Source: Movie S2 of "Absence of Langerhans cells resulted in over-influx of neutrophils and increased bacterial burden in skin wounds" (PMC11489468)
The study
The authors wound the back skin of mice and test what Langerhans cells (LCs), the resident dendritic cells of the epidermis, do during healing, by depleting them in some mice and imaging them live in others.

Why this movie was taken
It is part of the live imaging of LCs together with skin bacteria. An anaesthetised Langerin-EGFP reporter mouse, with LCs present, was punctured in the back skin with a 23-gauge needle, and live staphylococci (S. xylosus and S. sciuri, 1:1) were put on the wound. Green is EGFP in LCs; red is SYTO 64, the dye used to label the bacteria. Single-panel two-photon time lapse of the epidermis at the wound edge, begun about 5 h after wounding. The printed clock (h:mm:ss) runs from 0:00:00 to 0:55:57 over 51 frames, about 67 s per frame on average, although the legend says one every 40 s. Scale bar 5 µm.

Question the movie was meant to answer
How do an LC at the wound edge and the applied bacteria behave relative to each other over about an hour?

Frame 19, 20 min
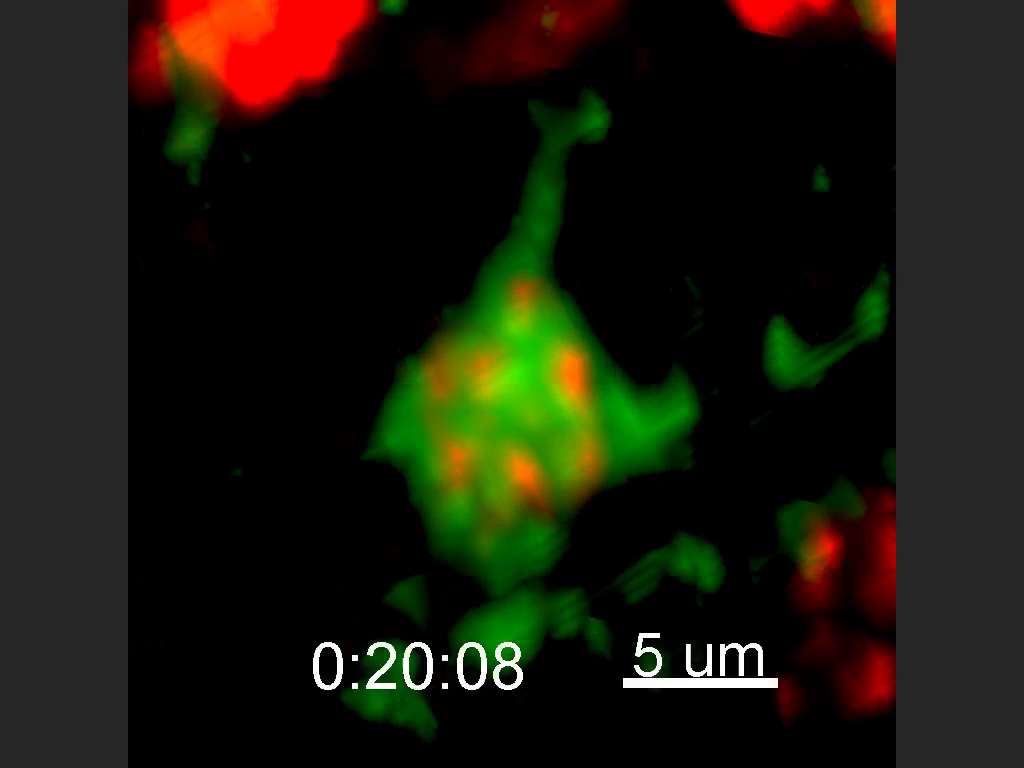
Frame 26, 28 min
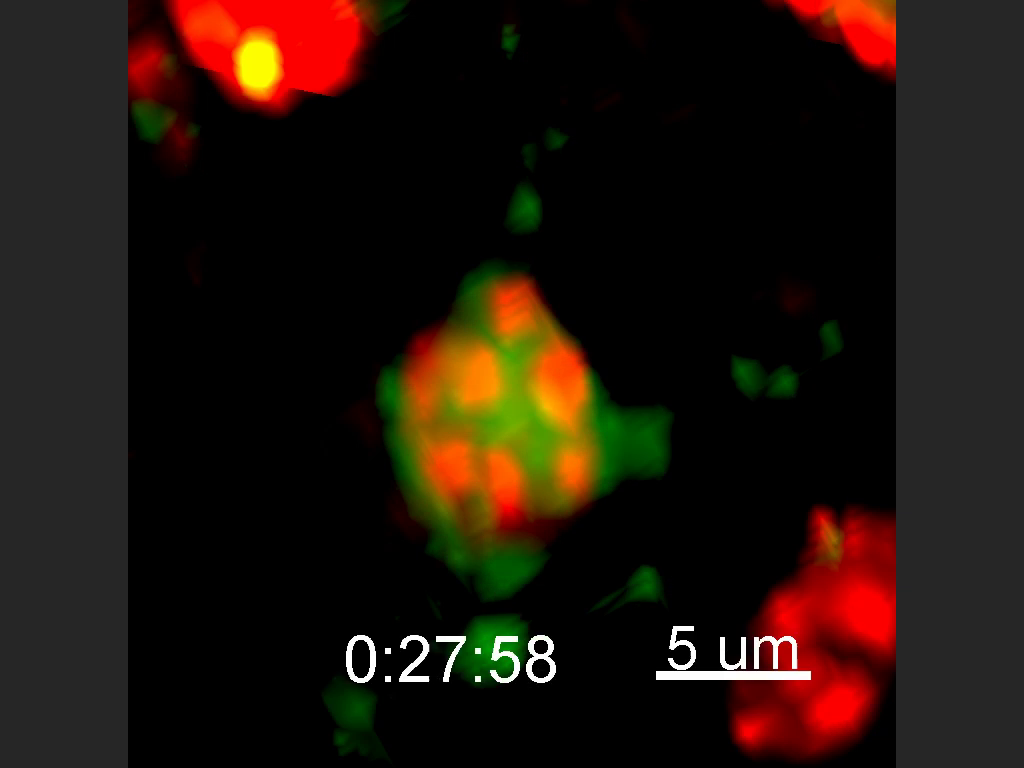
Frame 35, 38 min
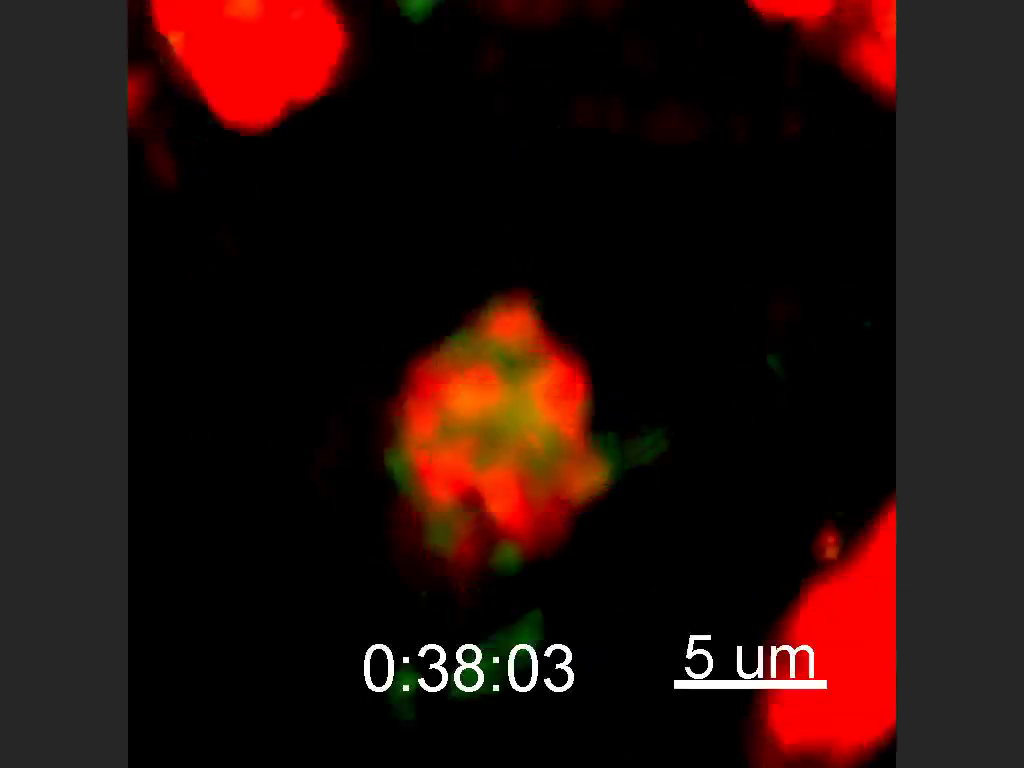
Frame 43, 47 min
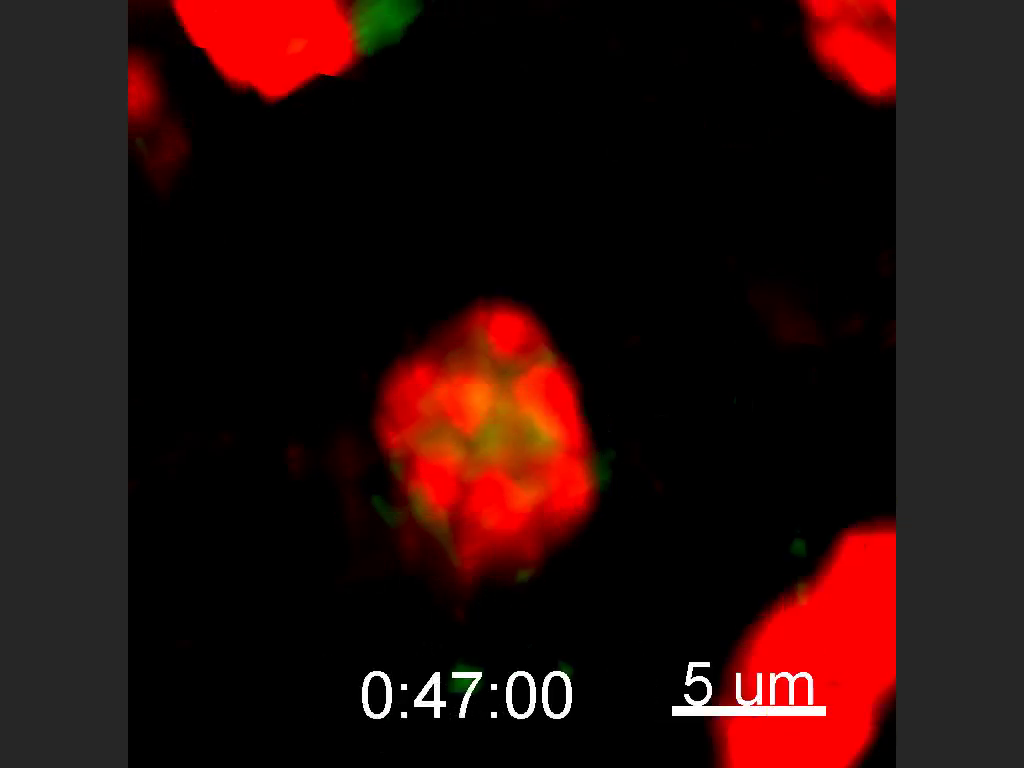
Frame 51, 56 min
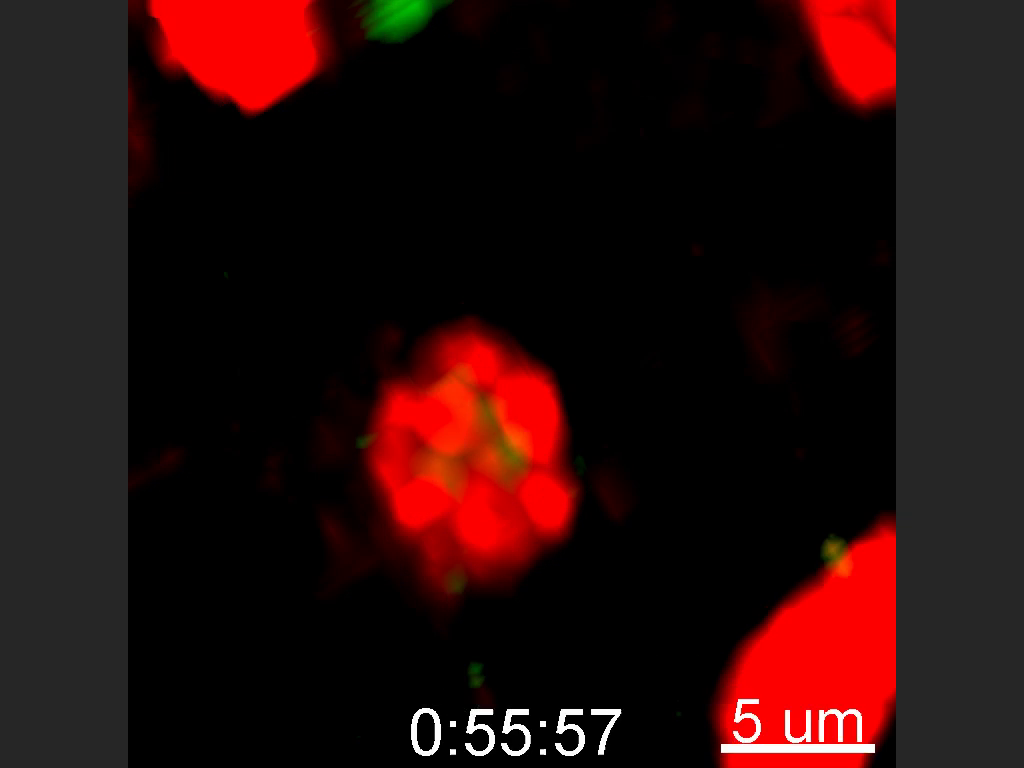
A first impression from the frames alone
The SYTO 64 signal in the Langerhans cell appears as a fixed set of foci that brighten in place, which looks more like its nucleus staining than bacteria being taken up. Seen: faint foci appear scattered over the body from about 11 min, reach six or seven by 13-15 min, then brighten and broaden together. They keep one arrangement (apex, pair, basal row) to 56 min. No particle enters, leaves, divides or changes place, and the oval is about 6 by 8 µm. Known: SYTO dyes bind host as well as bacterial nucleic acid, and mouse nuclei contain compact DNA-dense chromocenters. Inference: the Langerhans cell's chromatin is probably binding dye that has reached it. The legend reads the same signal as bacterial accumulation, so this changes the movie's main conclusion. A packed, immobile load of cocci is not excluded.

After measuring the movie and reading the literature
Red "bacteria" in Langerhans cell resemble its nucleus
In a movie said to show a skin immune cell swallowing red-dyed bacteria, the red signal in the one cell filmed comes up in place as a fixed, nucleus-sized cluster of spots, and one neighbouring area without the immune-cell label fills with red soon after, so the dye may be staining cell nuclei instead of marking swallowed bacteria.

The tests that would settle this cannot be run on the published files: there is no nuclear marker, dye-only wound, z-stack or genetically labelled bacteria. What follows concerns one Langerhans cell (LC) in one movie.

Movie S2 is published as an LC taking in stained staphylococci. The first reader saw a fixed set of foci brightening in place, and the pixels agree. Red over the cell body is almost absent until frame 11. Seven of seven foci then become visible at 12.3-14.5 min, and each takes about 8-13 min to brighten. Their arrangement persists: in 39 of 39 frames it matches the reference frame better than any rotated or mirrored version. No particle was seen entering, and the red nearby is too little to account for the gain. Dye loading a structure already there explains this well; cocci arriving one at a time do not.

The LC is not alone. One region at lower right has no resting EGFP (0% of its area in the early mean), yet fills with red three to four minutes later. That argues strongly against EGFP turning red, and shows that the filling is not confined to LCs. The region may be a keratinocyte nucleus, but another phagocyte is possible.

Several results do not help the nuclear reading. Foci in the neighbour did not keep stable positions. The shared time course among LC foci looked persuasive, but simulated bacteria arriving within two frames match it, so only the slow rise of each focus counts against a burst. Foci of 1.2-1.4 µm would fit cocci. Weak red lay under the cell and faded as the foci rose. Black clipping and saturation distort timing.

In the paper, one LC in Fig. 5H turns wholly red and two in Fig. 5I contain red, one as about six foci around an oval. The side views are streaks through depth and cannot separate nucleus from phagosome. The imaging Methods mention no wash or dye-only control.

The nearest paper opened states that SYTO9 labels host nuclei along with bacteria, so the pitfall is known and only this instance is new. I put host nucleic acid staining at about 75% and bacterial uptake at 15%. Dye entry through a damaged membrane is possible but untested. The colony counts do not rest on the dye, so the wider claim may stand; the visual evidence for phagocytosis is weaker than presented.

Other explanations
1. Bacterial uptake, as the legend says (about 0.15). For: live stained staphylococci were applied; focus size fits cocci; red beside the LC in frames 1-16 fades as the foci rise; entries within about 2 min would give the same shared time course. Against: no particle seen entering (0 events); each focus brightens over 8-13 min instead of in a step; too little nearby red in view to supply the gain; an EGFP-free neighbour also fills, although it could be another phagocyte. A packed load coming slowly into focus or gaining dye is not excluded.
2. Focus or depth drift revealing something already stained (about 0.06). For: green fades everywhere; 25-30 µm stacks at 1.5 µm steps could drift. Against: one pattern brightens for 40 min without changing.
3. Green-to-red conversion of EGFP (about 0.02). For: green falls as red rises; EGFP converts in live cells. Against: the neighbour had no EGFP in frames 1-12 yet reaches red 236; foci do not match green texture (-0.05 to 0.27 before the rise, -0.20 to -0.35 after).
4. Display scaling or gain (about 0.02 as sole cause). Against: background beyond 3 µm stays near zero and objects rise at different times. It does distort apparent onset and late broadening.

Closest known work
Nearest: PMC5073074 (opened). It states that SYTO9 labels host nuclei, mitochondria and cytoplasmic RNA as well as intracellular bacteria. Same: SYTO dye, live bacteria, host background. Different: dye added directly to infected cultured cells, another SYTO dye, no skin or LCs. Left as new: its likely occurrence in this published movie, where the red is read as uptake, and the time course of filling in an LC and an EGFP-free neighbour.
PMC3599614 (opened): SYTO 13 as cell-permeant nuclear stain, toxic in time-lapse; neurons, no bacteria.
PMC5699187 (abstract only): lipophilic dyes confound vesicle uptake.
PMC10353338 (abstract; opened, search terms found no passage): DiI transfers to host cells.
PMC5819297, PMC9616805 (opened): mouse chromocenters; no SYTO.
PMC4493561, PMC6829896 (opened): EGFP photoconversion, for rival 3.
PMC11489468 (source, opened): same signal, opposite reading.
No reinterpretation of this movie appeared in 10 searches, which match titles and abstracts only.

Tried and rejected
Movie S1 as a dye control: green only. EGFP as a nuclear marker: saturated early, no clear dark nucleus, so a separate nucleus is neither shown nor excluded. Green fade as proof of LC death: all green structures fade, dim pixels are clipped. Shared time course as proof against uptake: withdrawn as decisive, because simulated arrivals within 2 frames match it. Stable neighbour foci: not shown (cut by frame edge and scale bar). Other red regions as neighbours: one red from the start, one contains green. Fig. 5I side views as proof of internalised bacteria: streaks through depth. First pattern search had matches at its limit; repeated wider.

